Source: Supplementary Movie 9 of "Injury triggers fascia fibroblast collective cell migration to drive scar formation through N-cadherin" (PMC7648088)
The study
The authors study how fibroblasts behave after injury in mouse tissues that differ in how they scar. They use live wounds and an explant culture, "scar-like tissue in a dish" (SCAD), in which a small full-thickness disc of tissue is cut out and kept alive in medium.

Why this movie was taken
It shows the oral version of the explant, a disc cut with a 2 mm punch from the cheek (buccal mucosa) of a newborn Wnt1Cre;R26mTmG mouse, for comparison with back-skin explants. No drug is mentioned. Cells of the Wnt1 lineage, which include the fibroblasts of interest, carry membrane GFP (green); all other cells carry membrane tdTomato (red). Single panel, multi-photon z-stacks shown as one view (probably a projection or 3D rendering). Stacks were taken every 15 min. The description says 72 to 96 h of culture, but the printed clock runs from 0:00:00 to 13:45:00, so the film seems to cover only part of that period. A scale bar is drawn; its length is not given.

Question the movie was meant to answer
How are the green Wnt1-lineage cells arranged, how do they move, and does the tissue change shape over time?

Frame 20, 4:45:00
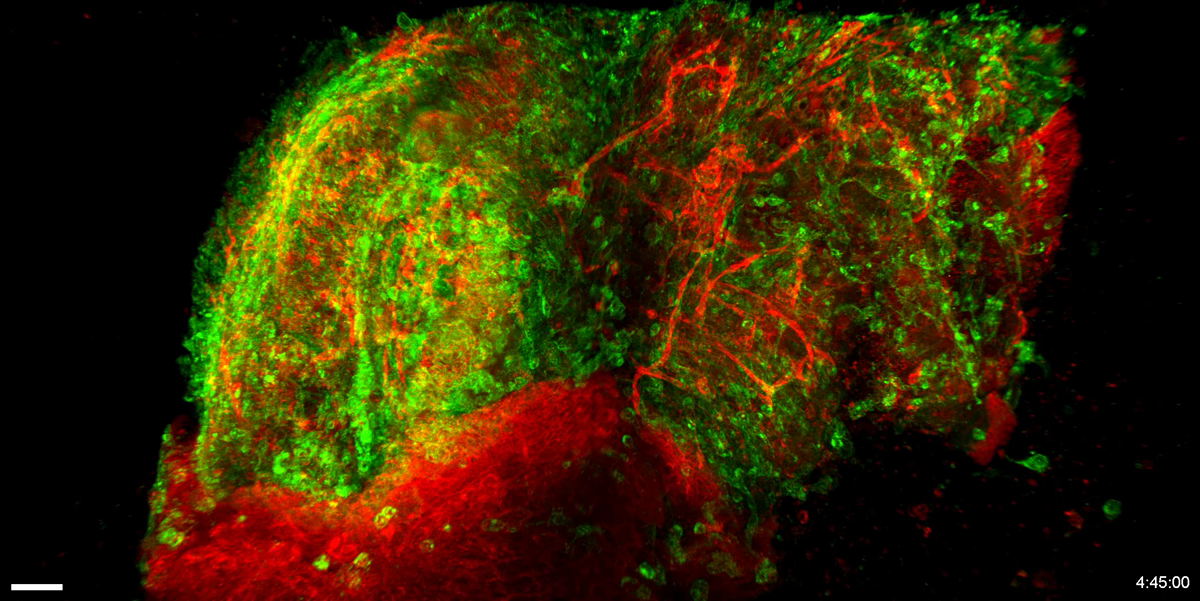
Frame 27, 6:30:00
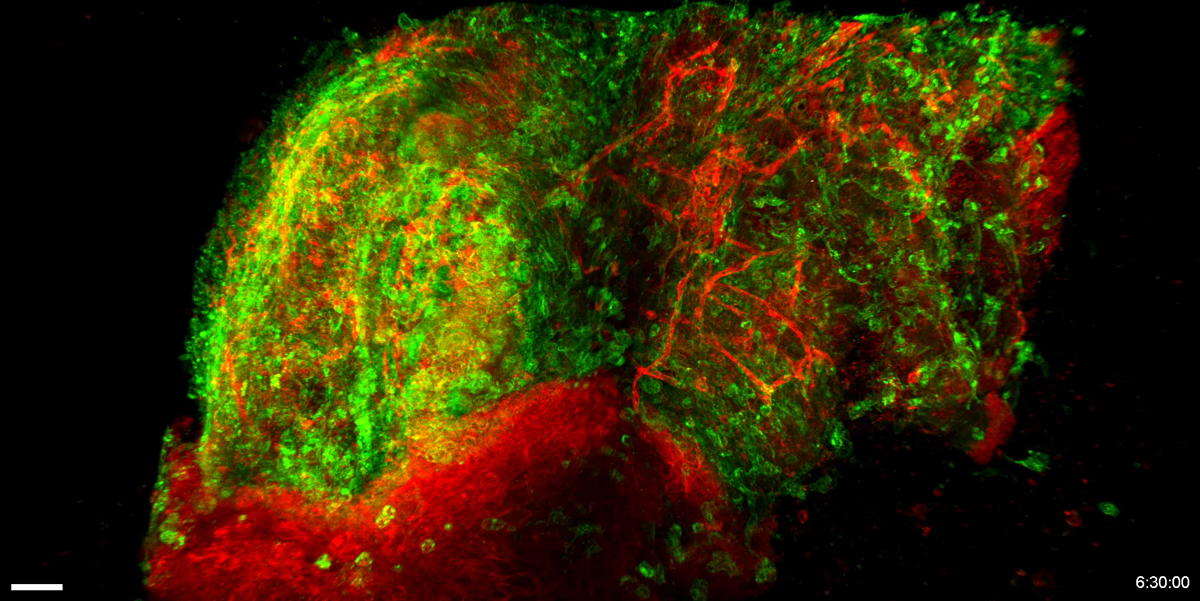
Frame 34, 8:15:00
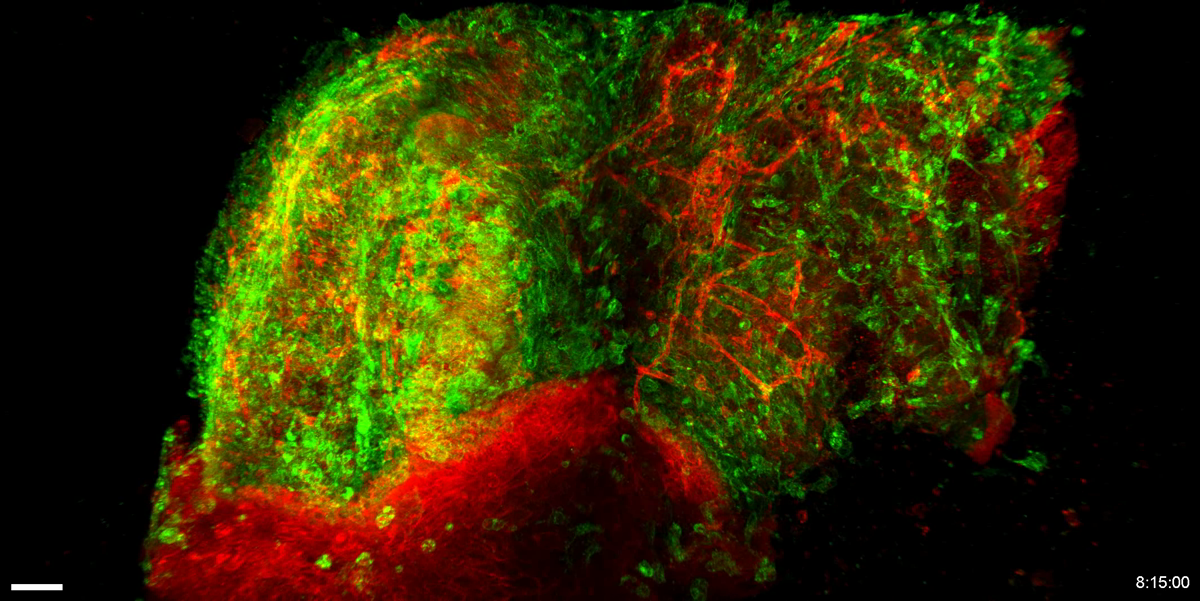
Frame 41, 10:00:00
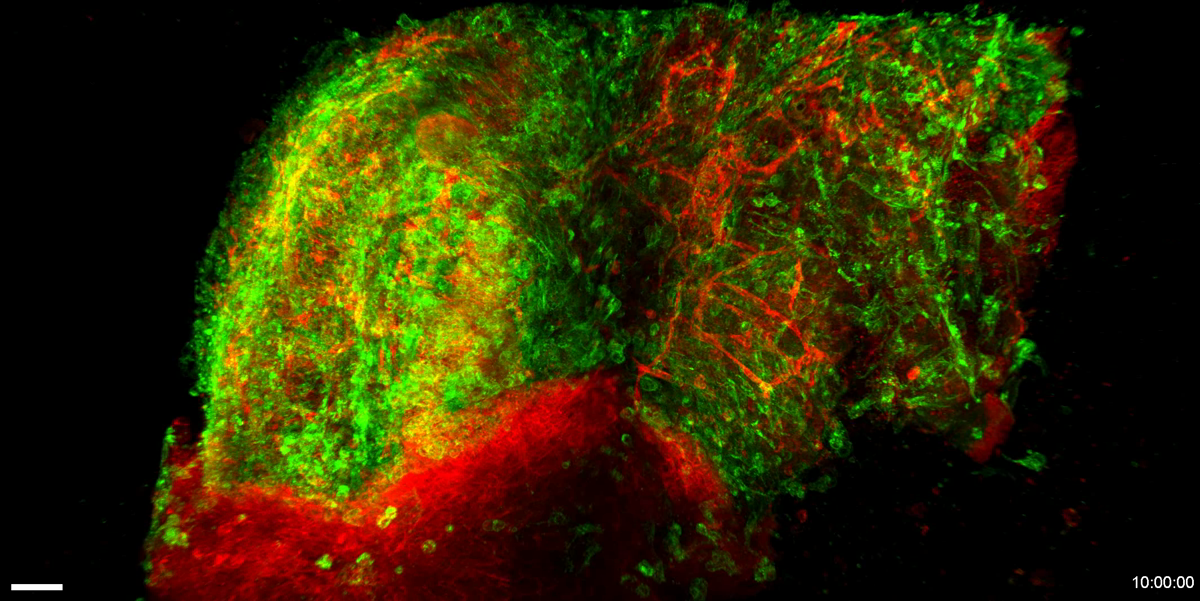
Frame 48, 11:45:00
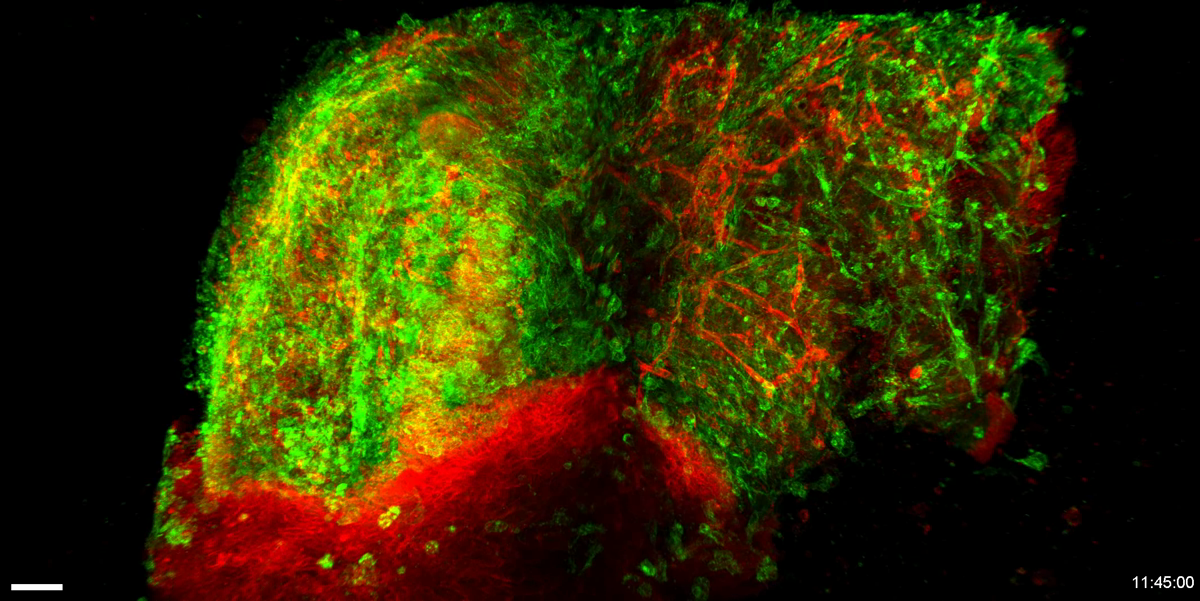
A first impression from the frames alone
Elongated, aligned GFP cells progressively fill the cleft between the two lobes. Frames: at 0:00 the cleft side of the GFP-rich lobe is dark, with scattered, often rounded GFP cells. From about 3:30 to 4:30 bright spindle-shaped profiles appear, many lying roughly along the cleft. By 10:30 to 12:45 a nearly continuous GFP-positive band occupies that side, although the lobes barely approach each other after 6:30. Inference: fibroblasts may be elongating, multiplying or moving into the gap and building a bridge of tissue. This local population change is easily missed if only explant width is measured. Deeper cells rising into view could look similar.

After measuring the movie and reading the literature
Cleft looks greener mainly because red fades
In one cheek explant the groove between two lobes seems to fill with green fibroblasts; much of this is red signal fading, a narrow strip at the groove's edge really does gain green, and the dark middle stays open.

What could not be tested comes first: whether cells enter, divide or rise from depth in the cleft. That needs nuclei or z-stacks, and this is one projected movie of one cleft.

The first reader saw spindle-shaped Wnt1-lineage cells progressively fill the groove between two lobes of a cheek explant. In the merged picture the cleft side does turn from red-brown to green. The separate channels show that two changes overlap.

The larger is loss of red. After registering the cleft, red falls in 40 of 40 small tiles, and in 38 of 40 it changes more than green. Pairing early green with late red reproduces 62-76% of the band's greening over the whole film and nearly all of the gap's. From frame 15, where the reader started, that share drops to 42-62% in the band and about 76% in the gap, so colour balance is not the whole story.

The smaller is a true local gain of green. GFP cells already cover this side in the first frames, but strips at its margin gain 1.23-1.57 fold, and two of them exceed 99-100% of comparable dim strips across the explant in both windows. The green edge advances about 21 pixels. I had first judged the green rise ordinary using larger tiles; the finer test overturns that for the margin. The dark middle, however, stays dark from frame 8 to frame 50, so neither filling nor a bridge is seen.

On shape, one border spindle clearly brightens and lengthens, while at least two others were elongated early. Alignment in the gap doubles, at the 94-96th percentile of boxes over the explant, and is flat in the band.

Causes are inferred only. Lobe edges shift and the texture changes in both channels, so deeper tissue turning into view is at least as likely as cell accumulation. Red loss is uneven, with the left lobe getting redder, yet three of three round red bodies in the cleft fade, so bleaching cannot be excluded.

Movie 7 shows dark gaps that stay open, although nuclear peaks in a box across them rise from 151 to 186 along with brightness. The source paper uses this film only to say that oral fibroblasts do not swarm (Fig. 3). The nearest known case is gap closure in collagen microtissues, which involves closure not seen here.

Verdict: the appearance is partly confirmed; much of it is a two-colour display effect; a narrow margin gain is real in the pixels and unexplained; bridging is not seen.

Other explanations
1. Cells truly accumulating or spreading at the cleft margin: for, strips x=75 and 85 at rank 0.99-1.00 among dim strips, green edge advances about 21 px; against, no nuclei or depth, strips chosen after looking, rank among all strips only 0.83-0.97 for x=75-95 from f2-5. About 0.35 as the cause of the margin gain.
2. Deeper tissue turning or flattening into the projection: for, lobe edges shift by 8-15 px and fine patterns in both channels decorrelate from 0.9 to 0.2-0.3; the outer gap loses green early, as a moving surface would; against, no z data. About 0.45 for the margin gain.
3. A tissue bridge across the cleft: for, margin advance; against, dark middle persists through f50 and lobes are not joined in view. About 0.05.
4. Alignment/elongation in general: for, 1 clear border spindle, gap alignment doubles; against, at least 2 others elongated early, band alignment flat, 94-96th percentile only. About 0.35 as a minor component.
5. tdTomato bleaching as the cause of red loss: for, early-fast decay and 3 of 3 round bodies fading; against, red rises in the left lobe and the flap is stable. About 0.35.
6. Display gain: green up in 84 of 99 tiles; contributes to the band's +24% but cannot explain why the margin strip exceeds the rest.

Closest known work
Nearest opened: PMC4799373 (passages). NIH-3T3 fibroblasts in collagen microtissues close gaps within 24 h by contraction, tangential migration along the edge and fibronectin scaffolding. Same: possible cells gathering at a gap edge. Different: primary oral explant, no closure of the gap seen, no cell tracks or matrix. What is left as new: only a narrow GFP gain at one cleft margin, cause unknown.
PMC7648088 (source, passages read): same explant, oral cells stochastic and not swarming; cleft not described.
PMC3764044 (abstract, introduction and part of Methods read): human dermal fibroblasts fill scaffold pores according to a tensioned-chord model over 1-7 days; static, artificial pores.
PMC8775990 (passages): multiphoton bleaching of tdTomato with steep power dependence; also cites fast EGFP bleaching, so it does not settle the cause.
PMC10213017 (passages): elongating migratory adipocytes in skin explants; other cells.
Other search hits were not opened.

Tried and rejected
My own claim that the cleft's green rise is ordinary for the explant: true for 60 px tiles (six cleft tiles, ranks 0.16-0.95) but false for the margin strips, so withdrawn. My claim that round red bodies stay bright: 0 of 3 do, withdrawn. The gap average as proof of no change: it hides opposite changes. Two of six large cleft tiles had red rising (1.14, 1.13); they were placed in fixed coordinates, and all 40 small registered tiles fall. Alignment jump at frame 51: present in every ROI, discarded. Nuclear counts in Movie 7 as a filling test: brightness-dependent. Pattern persistence to separate fading from turnover: uninformative.

